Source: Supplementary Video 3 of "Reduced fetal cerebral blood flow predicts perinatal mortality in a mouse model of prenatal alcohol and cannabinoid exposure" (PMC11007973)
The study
The authors expose pregnant C57Bl/6J mice daily on gestational days 12-15 to ethanol vapour, the cannabinoid agonist CP-55,940, both, or neither, and use ultrasound on days 11, 13.5 and 16 to examine blood flow in one fetus per dam.

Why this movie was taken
It appears to belong to a pair of colour Doppler recordings of the umbilical circulation at day 16, one from a drug-free control and one from an alcohol + cannabinoid fetus. Which of the two this is cannot be confirmed; the label reads only "SAC Cohort 8, G16 Green" (SAC = simultaneous alcohol and cannabinoid, the study name). The dam is under isoflurane. Greyscale shows tissue; inside the yellow box, colour shows flow velocity and direction along the beam (red-yellow positive, blue-cyan negative, scale ±180.5 mm/s). Single panel, Vevo 2100, 32 MHz; depth ruler at right, 1-10 mm. A frame counter runs to 100; the real frame interval is not given.

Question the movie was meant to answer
How are the two flow directions arranged in the umbilical vessels, and does this vary over time?

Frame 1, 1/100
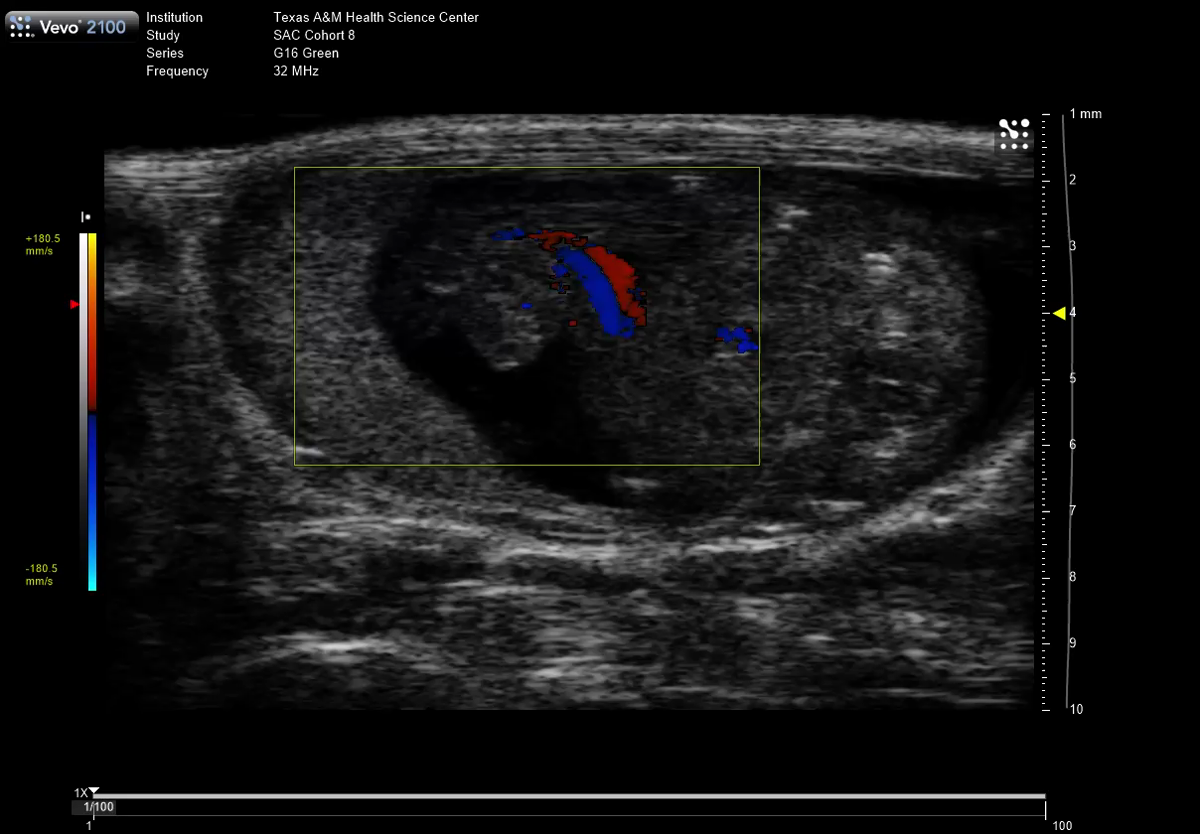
The umbilical cord is carrying blood both ways between fetus and placenta, its two opposed streams lying side by side. In the mouse, the cord normally has one artery, which takes oxygen-poor blood from the fetus to the placental labyrinth, and one vein, which returns oxygenated blood. The fetal heart drives the arterial stream in pulses, and placental resistance sets how much flow persists in diastole; venous flow is normally steadier. The study asks whether ethanol and a cannabinoid agonist, which could act on vessel tone or placental development, disturb this circulation.

Here the fetus lies in dark amniotic fluid within the uterus, and the even-textured tissue across the fluid is probably placenta. Two curved, touching streams run for over a millimetre beside the fetal body, negative on the inner side of the curve and positive on the outer, as expected for a paired artery and vein. Both register well below the scale limit, although beam angle affects that reading. Where the pair bends at its shallow end, the signal thins and changes sign, probably because the vessels turn relative to the beam. A separate negative patch deeper in the fetus may be an internal vessel. Direction alone cannot yet say which stream is arterial; pulsation over the coming frames might.

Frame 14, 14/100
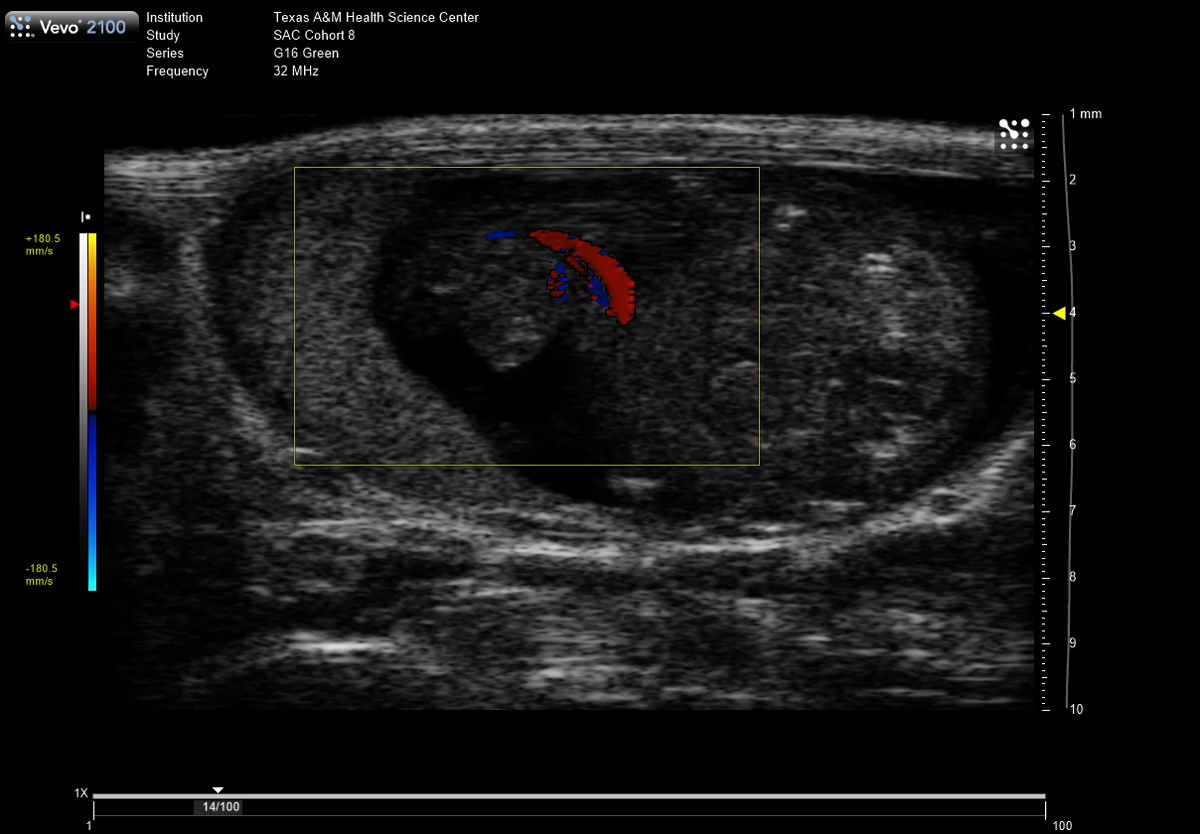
The inner, negative stream is probably the umbilical artery, because its detectable flow comes and goes as a fetal heartbeat would drive it. It starts as a broad band, fades almost completely, returns near clock 8, and is now reduced to fragments, while the outer, positive stream stays continuous, as expected of the vein. The negative patch deeper in the fetus fades and returns roughly in step with the inner stream and is absent now, so it may be a fetal vessel driven by the same pulse.

Between beats, arterial blood probably slows below the Doppler detection threshold as the placental bed resists run-off. The outer stream is widest when the inner one is weak, and at the arterial peak shared pixels may hide part of it. Yet it already narrows at clock 6, while the inner stream is at its weakest, so venous return itself may also slow late in the beat. Low or absent diastolic flow can be normal in the mouse umbilical artery during much of gestation, so this fading does not indicate drug exposure. Sparse sampling prevents a heart-rate estimate.

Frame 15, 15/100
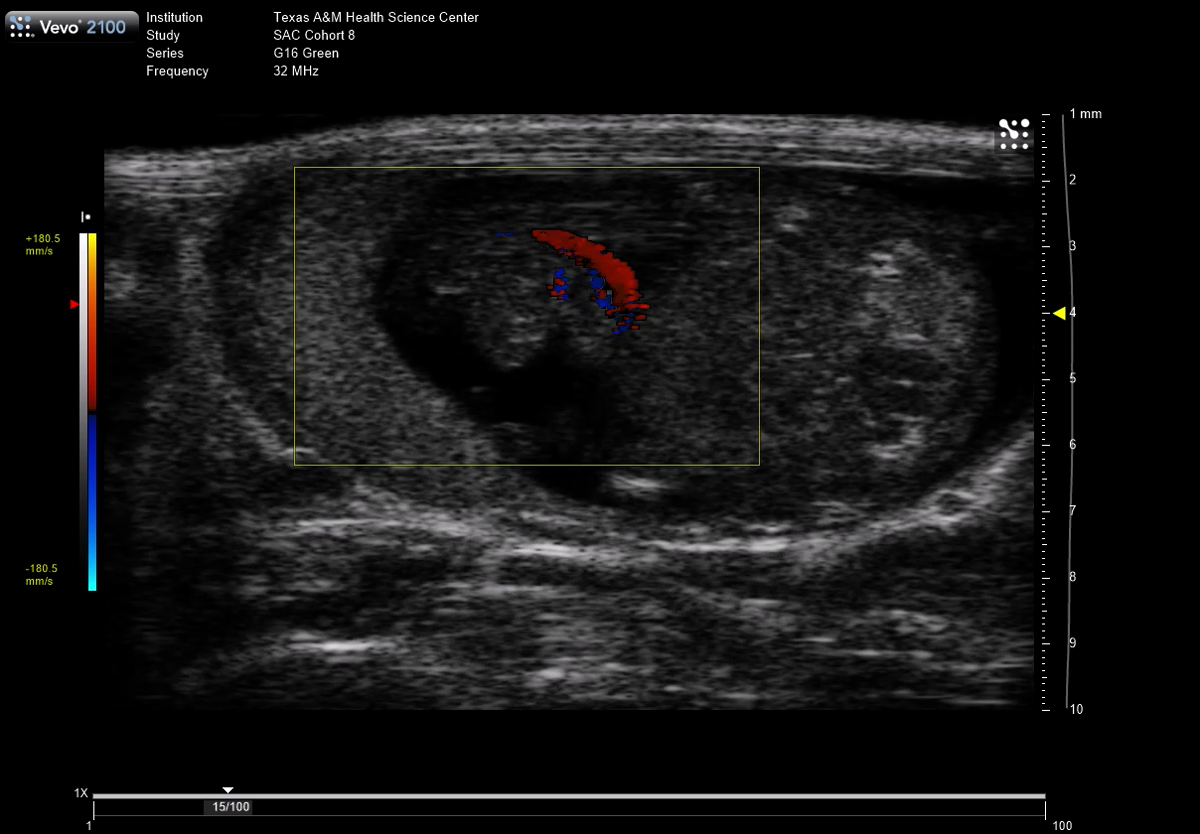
The whole scan plane shifts between these frames, probably with a maternal breath. Fetal echoes, the fluid outline and the maternal tissue beneath the uterus all change together, which fits passive displacement better than the fetus moving itself. Mice under isoflurane often breathe in brief, separated excursions, but the missing frame interval prevents confirmation.

Blood still runs along the outer, positive stream, supporting its reading as the umbilical vein. Its deeper end breaks into flecks of mixed sign, probably because the moving section cuts the curved cord differently or tissue motion adds to the Doppler signal, so this need not mean flow reversed there. The presumed artery remains reduced to fragments, consistent with slow flow late in the cardiac cycle. A small mixed-sign cluster nearby on the fetal side persists, perhaps another vessel segment near detection threshold. Because breathing can also alter what is detected, only arterial changes that recur while the tissue is still can be credited to the fetal heartbeat.

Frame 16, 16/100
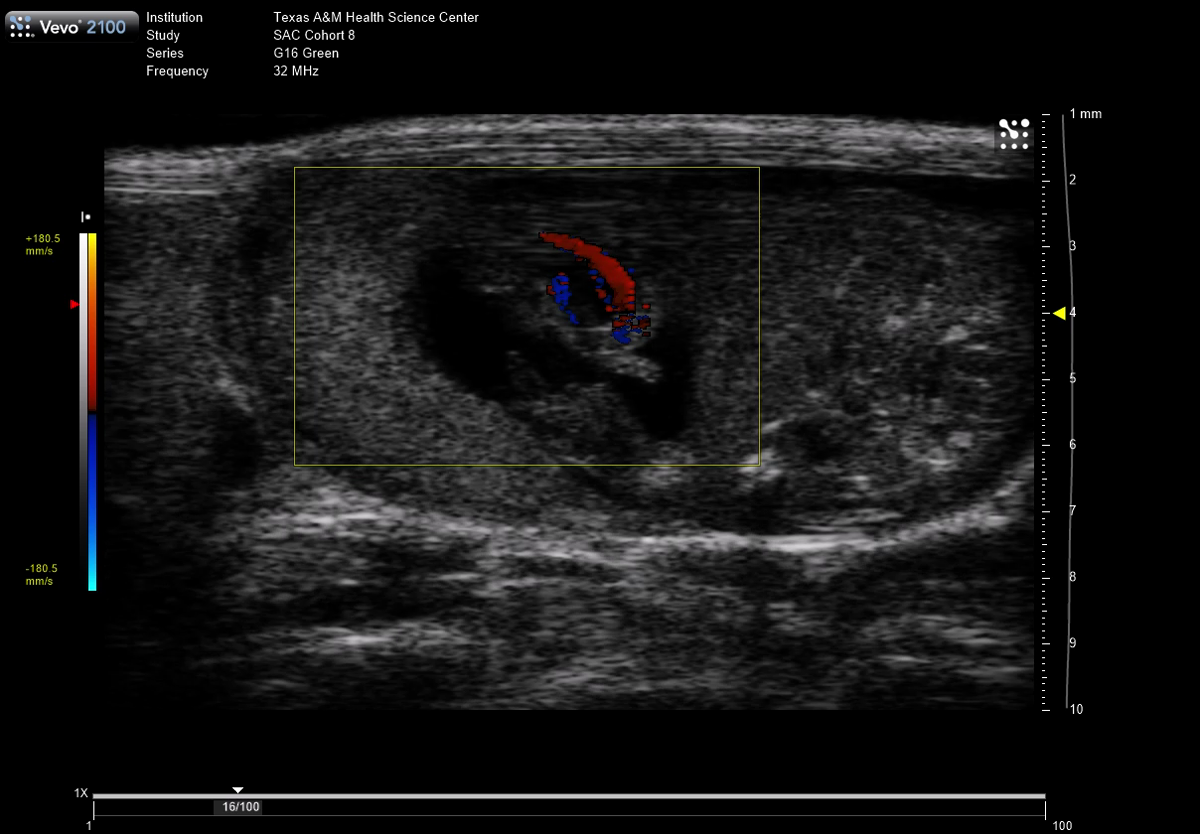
The dam's tissues and the whole conceptus are still shifting through the scan plane, so the section now cuts different anatomy while blood flow in the cord persists. Amniotic fluid opens on both sides of an echogenic structure just beneath the vessels, perhaps a fetal limb or a fold of cord, and the larger tissue mass beyond the fluid shows a new internal pattern. A change this large in one frame fits passive displacement, probably by breathing, better than fetal growth or posture.

The presumed vein still carries continuous positive flow, but its stream is narrower, probably because the plane now grazes it; constriction cannot be inferred. Its deep end remains mixed in sign. The presumed artery stays fragmentary, while the small cluster on the fetal side becomes mostly negative. That could be a returning arterial pulse or a newly aligned vessel, and motion prevents separating them. Colour averaging across frames could also hold flow signal where tissue has already moved.

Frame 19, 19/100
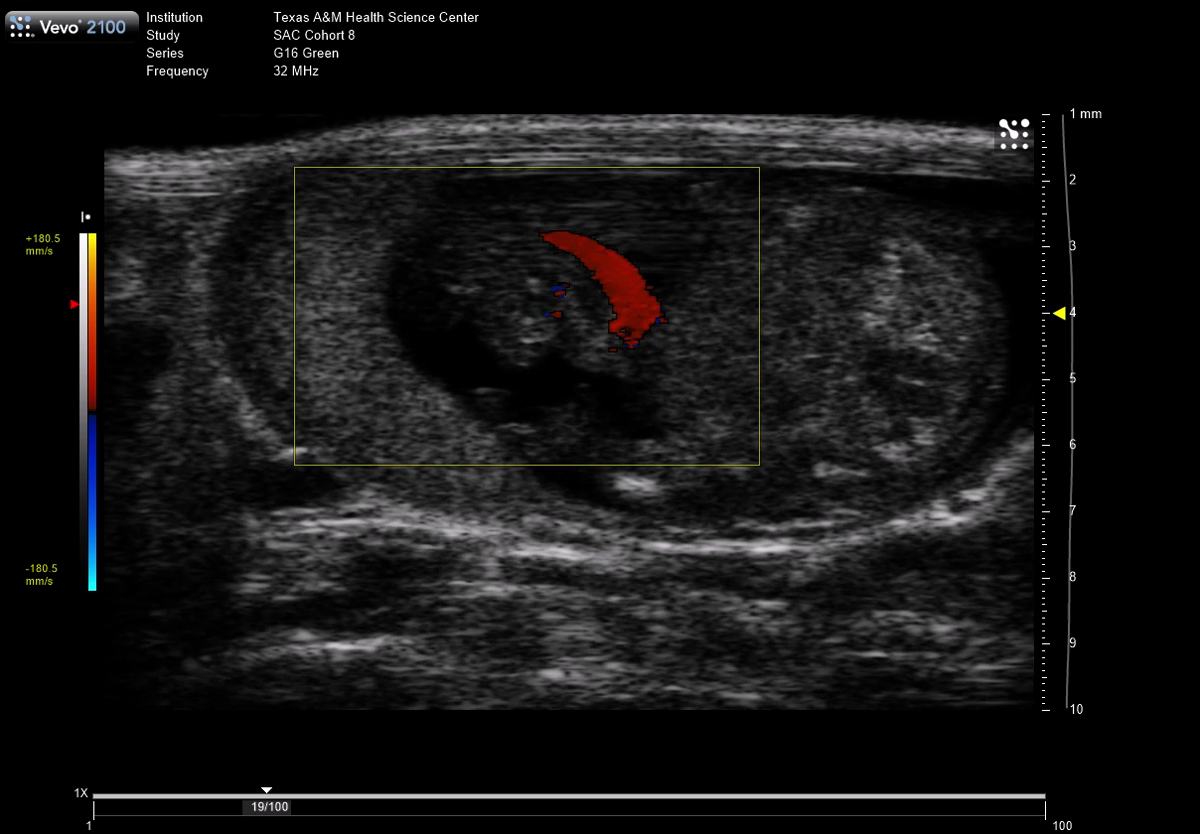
The dam's tissues are swinging back through the scan plane, which strengthens the reading of one maternal breath. The displacement is greatest one frame after the last note; the fluid pocket and fetal echoes then retrace their course over two frames, but are only about halfway to their earlier arrangement. A fetus moving itself would be less likely to reverse along with the maternal tissue.

The presumed umbilical vein follows this course. Its stream breaks up at the far point of the swing, with opposite signs side by side at its deep end, then becomes a broad, continuous positive band. That recovery supports a grazing section, rather than vessel constriction, as the cause of the earlier narrowing.

The fetal-side negative cluster is strongest around the far point and now nearly gone, so displacement probably brought it into alignment, though a coincident pulse is possible. The presumed artery is now undetectable beside strong venous flow, consistent with slow flow between beats, but the plane may also simply miss it.

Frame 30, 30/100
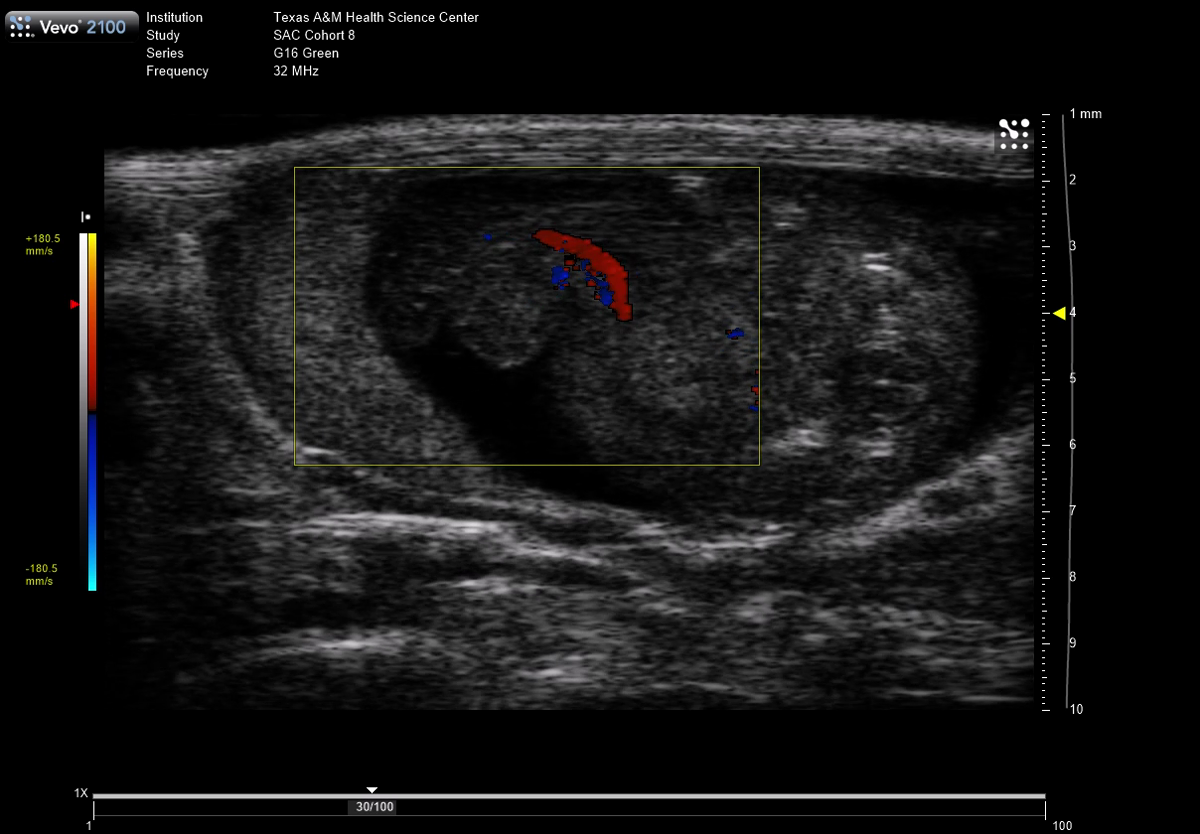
A fresh arterial pulse probably crosses the cord, this time while the tissue is nearly still. The inner, negative stream is absent two frames after the last note, appears as a thin strip, becomes a broad band near clock 24 beside the positive stream, then breaks into fragments. Its rise occurs with little change in the fetal and maternal outlines, so breathing explains it poorly; this strengthens its identity as the umbilical artery. The fetal-side cluster strengthens with the artery, so it may be a vessel fed by the same pulse.

The presumed vein flows throughout, but it narrows by about a third at clock 22, before the arterial band appears and with the tissue quiet. Neither shared pixels nor the plane explains that well, so venous return probably slows just ahead of each pulse, perhaps as the fetal atria contract. It is narrowing again now while arterial signal is sparse.

From clock 27 the conceptus slides gradually to a new section, opening a fluid cleft and bringing weak flow specks into the larger tissue mass. This is slower and smaller than the breath, so it may be late resettling of the dam rather than another breath.

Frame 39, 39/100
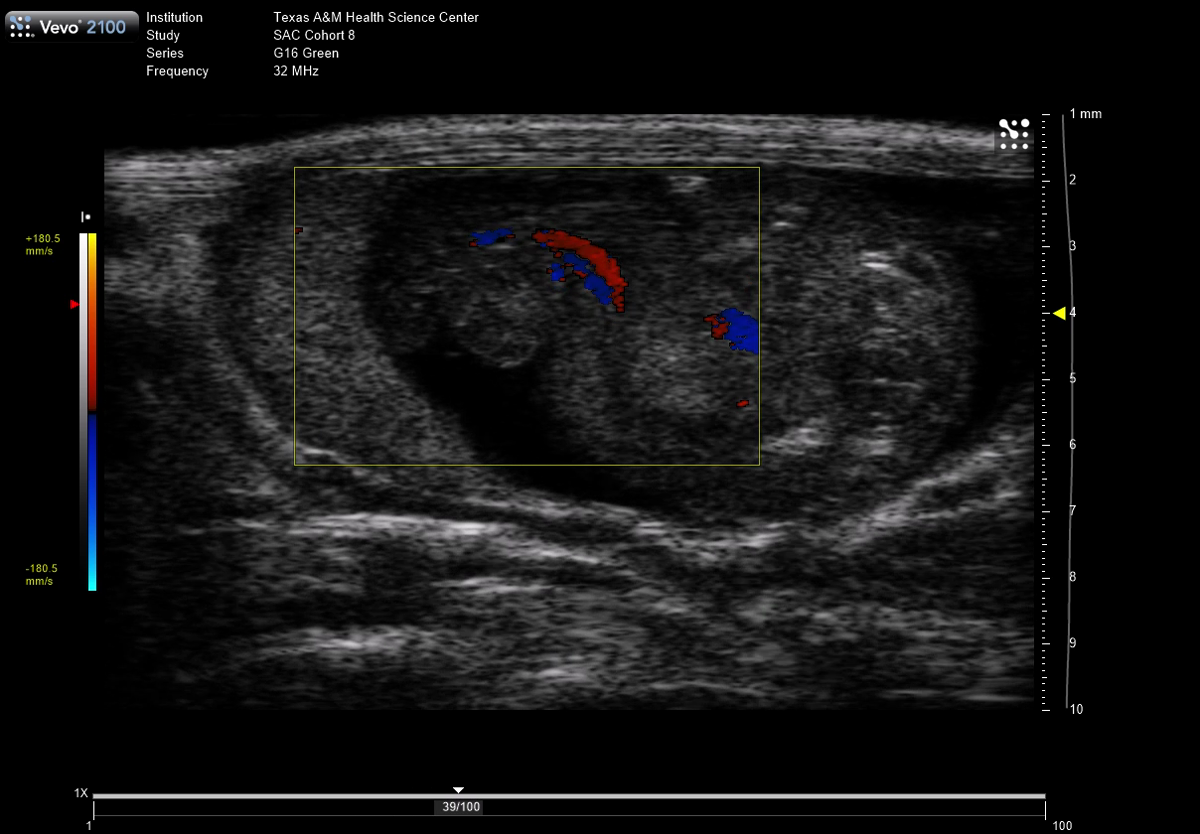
Another pulse probably passes through the umbilical artery as the conceptus finishes its slow slide. By clock 32 the fetal and maternal outlines are still, in a plane different from the one the recording began in. The inner, negative stream grows from fragments to a broad band within two frames, about eight after the previous peak, then shrinks while the presumed vein flows on. The vein is thinnest at the arterial peak, broadest about four frames later, and thin again now while the artery is still sparse. It therefore seems to pulse out of step with the artery, beyond what shared pixels can explain.

Flow past the shallow bend stays negative after the artery fades, swells as the vein does and meets it there. It is probably the same vein continuing over the bend, where beam angle changes the sign without any reversal of blood flow.

The larger tissue mass is probably the fetal body; a companion recording, apparently of this fetus, samples a middle cerebral artery in its far part. Nearer the cord, probably in the trunk, a negative patch strengthens one frame before the arterial peak, gives way to mixed signs, and is strong again now while the artery is sparse. It could be a heart chamber or large vessel upstream of the cord, but sampling is too coarse to establish that.

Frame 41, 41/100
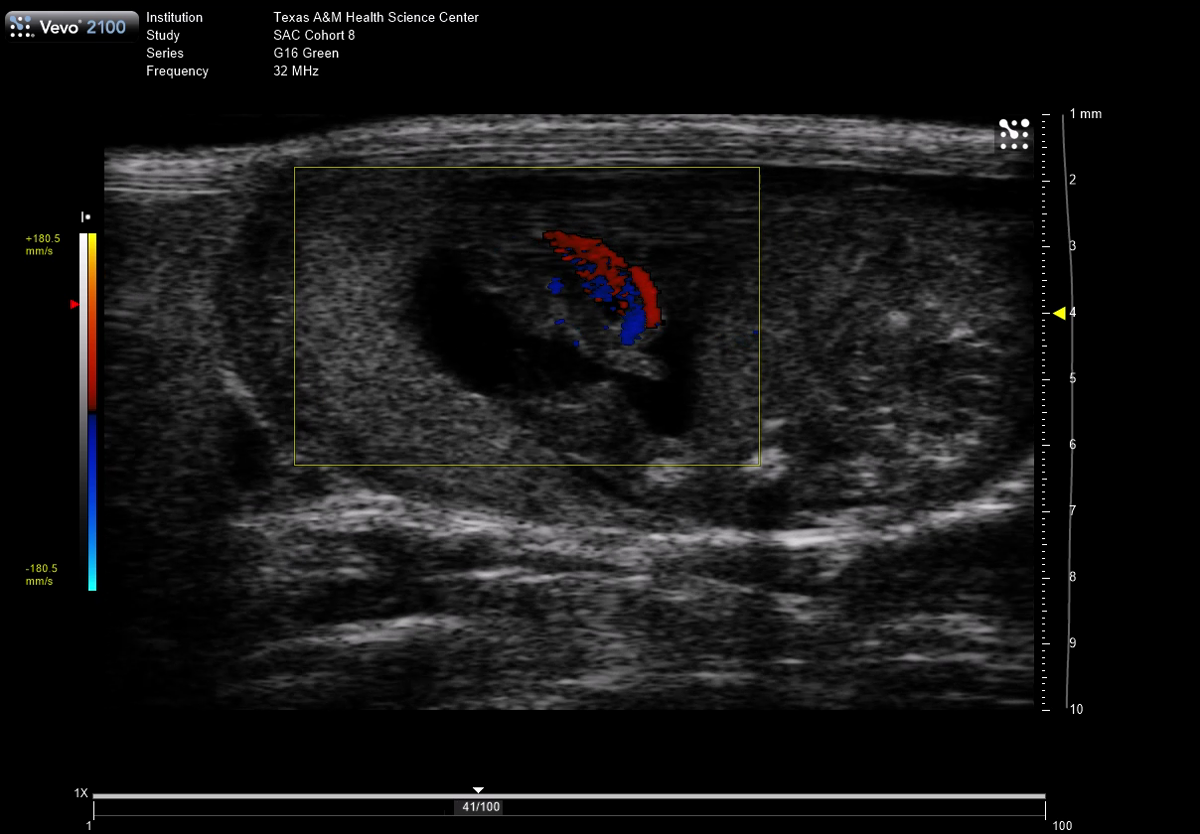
The dam probably takes another breath, carrying the conceptus through the scan plane. The fetal skeletal echoes and maternal tissue already change clearly in the first frame and more strongly in the second. Amniotic fluid again opens around an echogenic structure beneath the vessels, much as in the earlier breath. That return suggests the structure lies in a neighbouring plane and is brought into view passively, rather than being a limb the fetus has just moved.

The cord still carries both streams throughout. The presumed vein goes from a short, partly broken arc to a longer positive stream with a mixed-sign middle, ending beside a compact negative patch. That patch could be the artery newly aligned with the beam, but the last two still-tissue pulses lay eight frames apart, which puts the next one about now. A real pulse therefore probably contributes, although motion prevents separating them.

The negative signal past the shallow bend drops out as the plane moves. The strong patch in the presumed trunk first breaks into flecks, then nearly disappears; because the tissue is already shifting, this loss cannot be credited to the fetal heartbeat.

